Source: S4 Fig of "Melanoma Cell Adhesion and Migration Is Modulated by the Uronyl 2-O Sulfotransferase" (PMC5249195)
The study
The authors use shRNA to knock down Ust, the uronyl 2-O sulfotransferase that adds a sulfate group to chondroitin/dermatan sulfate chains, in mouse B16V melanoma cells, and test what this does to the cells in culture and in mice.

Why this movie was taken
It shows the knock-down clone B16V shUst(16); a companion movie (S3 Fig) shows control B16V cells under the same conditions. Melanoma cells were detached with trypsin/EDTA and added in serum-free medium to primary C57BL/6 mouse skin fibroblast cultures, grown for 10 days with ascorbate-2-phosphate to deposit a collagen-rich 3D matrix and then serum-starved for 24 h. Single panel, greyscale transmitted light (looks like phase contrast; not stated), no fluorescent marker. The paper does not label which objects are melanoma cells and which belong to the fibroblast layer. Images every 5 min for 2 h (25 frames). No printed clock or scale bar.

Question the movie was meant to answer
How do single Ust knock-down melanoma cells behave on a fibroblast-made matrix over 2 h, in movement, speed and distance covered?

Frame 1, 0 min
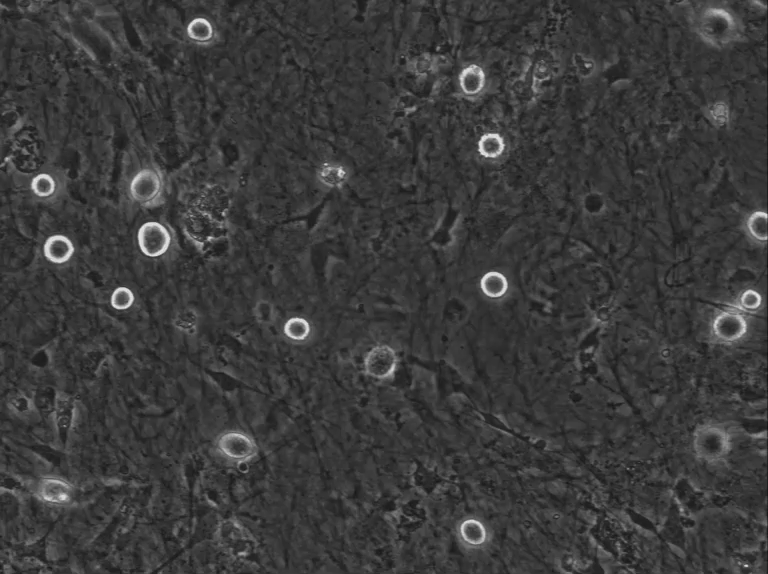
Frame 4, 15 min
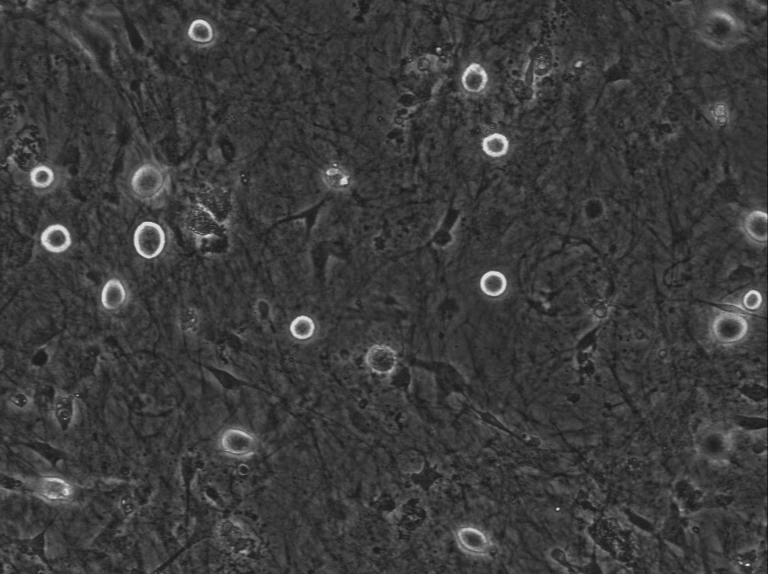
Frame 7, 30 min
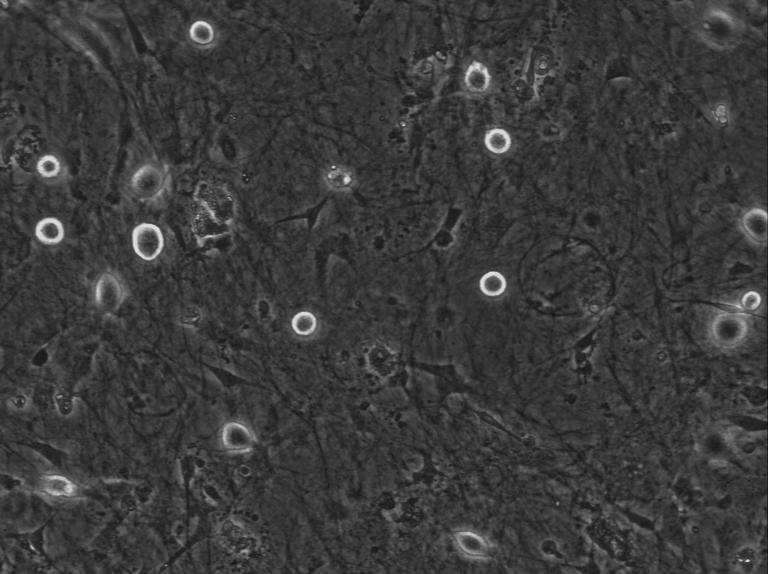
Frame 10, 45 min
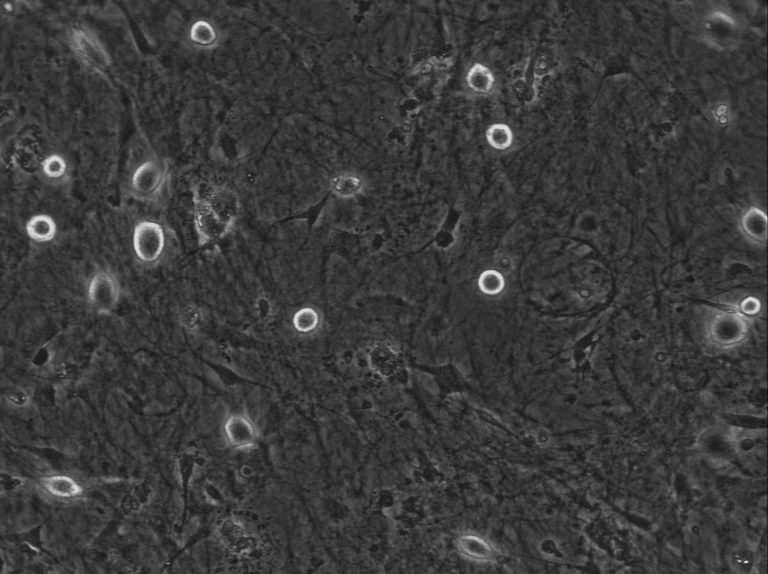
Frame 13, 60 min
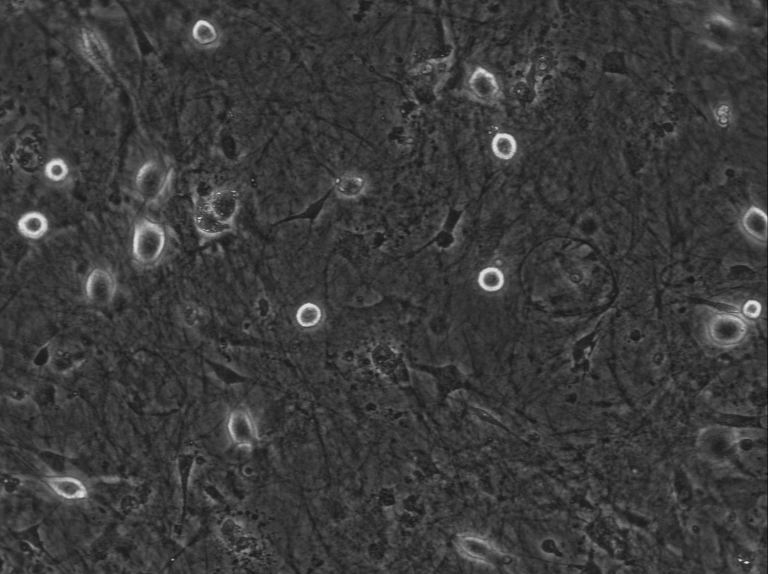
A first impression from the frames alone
A melanoma cell keeps a nearly constant course while its shape cycles, and travels broadside to its long axis. Seen: the cell goes from sphere to egg with a thin skirt (about 15-65 min), becomes rounder and brighter (about 70-105 min), then dims again (115-120 min). By eye, its centre keeps moving toward the left edge in small, similar steps, somewhat faster in the first 20 min, and ends nearly two starting diameters away. While it is egg-shaped, its long axis lies roughly across the direction of travel. Known: mesenchymal cells usually elongate along their path, whereas keratocyte-like cells can move broadside behind a wide front. Inference: either a broad, hard-to-see front drives it, or its motor or carrier is independent of the cycle of gripping and rounding. Speed that does not depend on visible spreading is not what simple adhesion-limited crawling predicts.

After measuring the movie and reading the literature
Melanoma cell drifts one way while changing shape
One melanoma cell kept moving in roughly one direction for two hours while it flattened, tilted across its path and partly rounded up again, which most likely reflects ordinary slow movement of a weakly attached cell, although a dark patch of unknown nature travelled behind it.

What came out against the finding comes first. Constant speed fails: the cell is fastest, 2.9 px per frame, while still round, then about 1.4-2.1. Independence of speed and shape is untested in effect: 24 steps from one cell show no link, but would detect a correlation of 0.5 only 65% of the time. 'Broadside' is oblique, about 55-65 degrees to the net path and 26-43 degrees in frames 10-16. None of 25 other tracked cells has a median angle above 55 degrees. No wide front is visible; the pale rim is on the trailing and upper sides.

What is seen is one cell moving about 42 px left and slightly up in two hours, with straightness 0.81 and a left edge that never reverses. It starts as a bright sphere, becomes an egg with aspect ratio 1.4-1.55 and a dim halo, then partly rounds and brightens before dimming again. This is one sequence, not a cycle.

Is it carried? Bulk carriage is excluded, since texture 42-55 px away moves only about a tenth as far. Two dark patches follow it after frame 5. The front one predates contact, and its displacement is the largest of 182 smooth dark-spot tracks. But its co-moving average is no darker than chance, and its identity lapses in four frames. The rear one is robust, as dark in only 0.2% of 600 random placements, but appears after spreading and lags by 7 px from frame 8. It may be the cell's own tail. A co-moving patch stood out in 1 of 5 mobile cells, about 6% after allowing for five cells. Carriage is therefore possible but weak.

Steady travel is not special to this shape: in the same movie 2 of 14 tracks reach straightness 0.75, and the other belongs to a cell that stays round. The clone adheres poorly, so slow movement by a loosely held cell is expected; that cause is inferred, not tested.

The paper plots paths, mean speed and distance (Fig 2D-F), and one leftward path resembles this one without being identified. I found no shape or carriage analysis. Nearest related results show movement in round or weakly adhering states. What is left as new is one cell's posture and its following patch.

My commitment: ordinary slow movement about 55%; patches as cell parts or pushed material 20%; carriage 15%. A fibroblast membrane marker on many cells would decide it.

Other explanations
1. The patches are part of the cell (a thin tail), halo shadow or pushed material, the cell itself crawling in an unusual posture (about 20%; compatible with explanation 1 for the motor). FOR: the lower-right patch appears only after spreading, lies behind, and is the one robust co-moving signal (0.2% of 600 random placements as dark for frames 5-25, 0.5% for frames 8-25). AGAINST: the upper-left patch predates contact.
2. Carried by or tethered to a moving fibroblast-layer body (about 15%). FOR: the upper-left patch is still in frames 2-5, then goes (-27,-16) px with the cell, the largest displacement of 182 smoothly tracked dark spots (99th percentile 21 px); texture 28 px away co-moves in two sectors, though dim halo may leak into those patches. AGAINST: the co-moving average in the upper-left sector is no darker than chance (74-77% of random placements as dark; halo light may mask it); the tracker loses contrast there in frames 7-9 and 17; step correlation with the cell is 0.28; fastest travel precedes coupling; texture directly ahead is still; the rear patch lags. A co-moving patch stood out in 1 of 5 mobile cells (1.3% of 150 placements), which is about 6% after allowing for five cells.
3. Keratocyte-like broadside crawling (about 5%). AGAINST: no leading sheet, oblique variable angle, 0 of 25 other cells.
4. Drift, fluid flow or bulk matrix (about 5%). AGAINST: small drift and cells going other ways. Local flow before attachment, in the first 20 min, is not excluded.

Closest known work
Nearest: PMC5249195 (source, opened in passages): same cells and paths; slow movement and poor adhesion are already reported. Left as new: only the description of one cell's oblique posture and its following patch. 
PMC8423822 (opened, passages): A375-M2 melanoma in microchannels; blocking focal adhesion formation about doubles the speed of blebbing cells. Same: melanoma movement need not rise with adhesion. Differs: confinement, blebs, human cells. 
PMC3086868 (opened, passages): fish keratocytes at low adhesion are small, round, slow and still move. Same: motion persists in round, weakly adhering states. Differs: cell type, defined surface, and there speed does depend on adhesion. 
PMC3519494 (opened, passages): breast cancer cells with fibroblasts move faster and, with tumour fibroblasts, straighter. In the passages read I saw no test of passive carriage. 
PMC4651903 (not opened; search entry only): TGF-beta promotes rounded, amoeboid melanoma migration.

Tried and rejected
Blob axis: rejected because the mask becomes a horseshoe when the lower halo fades; replaced by a halo ridge and ellipse, still uncertain in frames 6-16. Dark-spot control: 677 tracks, many with jumps; only 182 smooth ones used. Bulk-matrix carriage: rejected by ring flow. Two-patch carriage: the upper-left sector failed its own random-placement test, so I lowered carriage from 25% to 15%. Step correlation with patches: 0.28 and 0.62. Shape-speed test: underpowered. Control movie: 13 of 18 chosen cells gave usable tracks, and some touch or merge, so its angles and straightness are rough. Seven searches (eight in all with the title search) found no direct match for fibroblast transport of tumour cells. Missing and not possible here: fibroblast marker, actin and adhesion reporters, matrix beads.

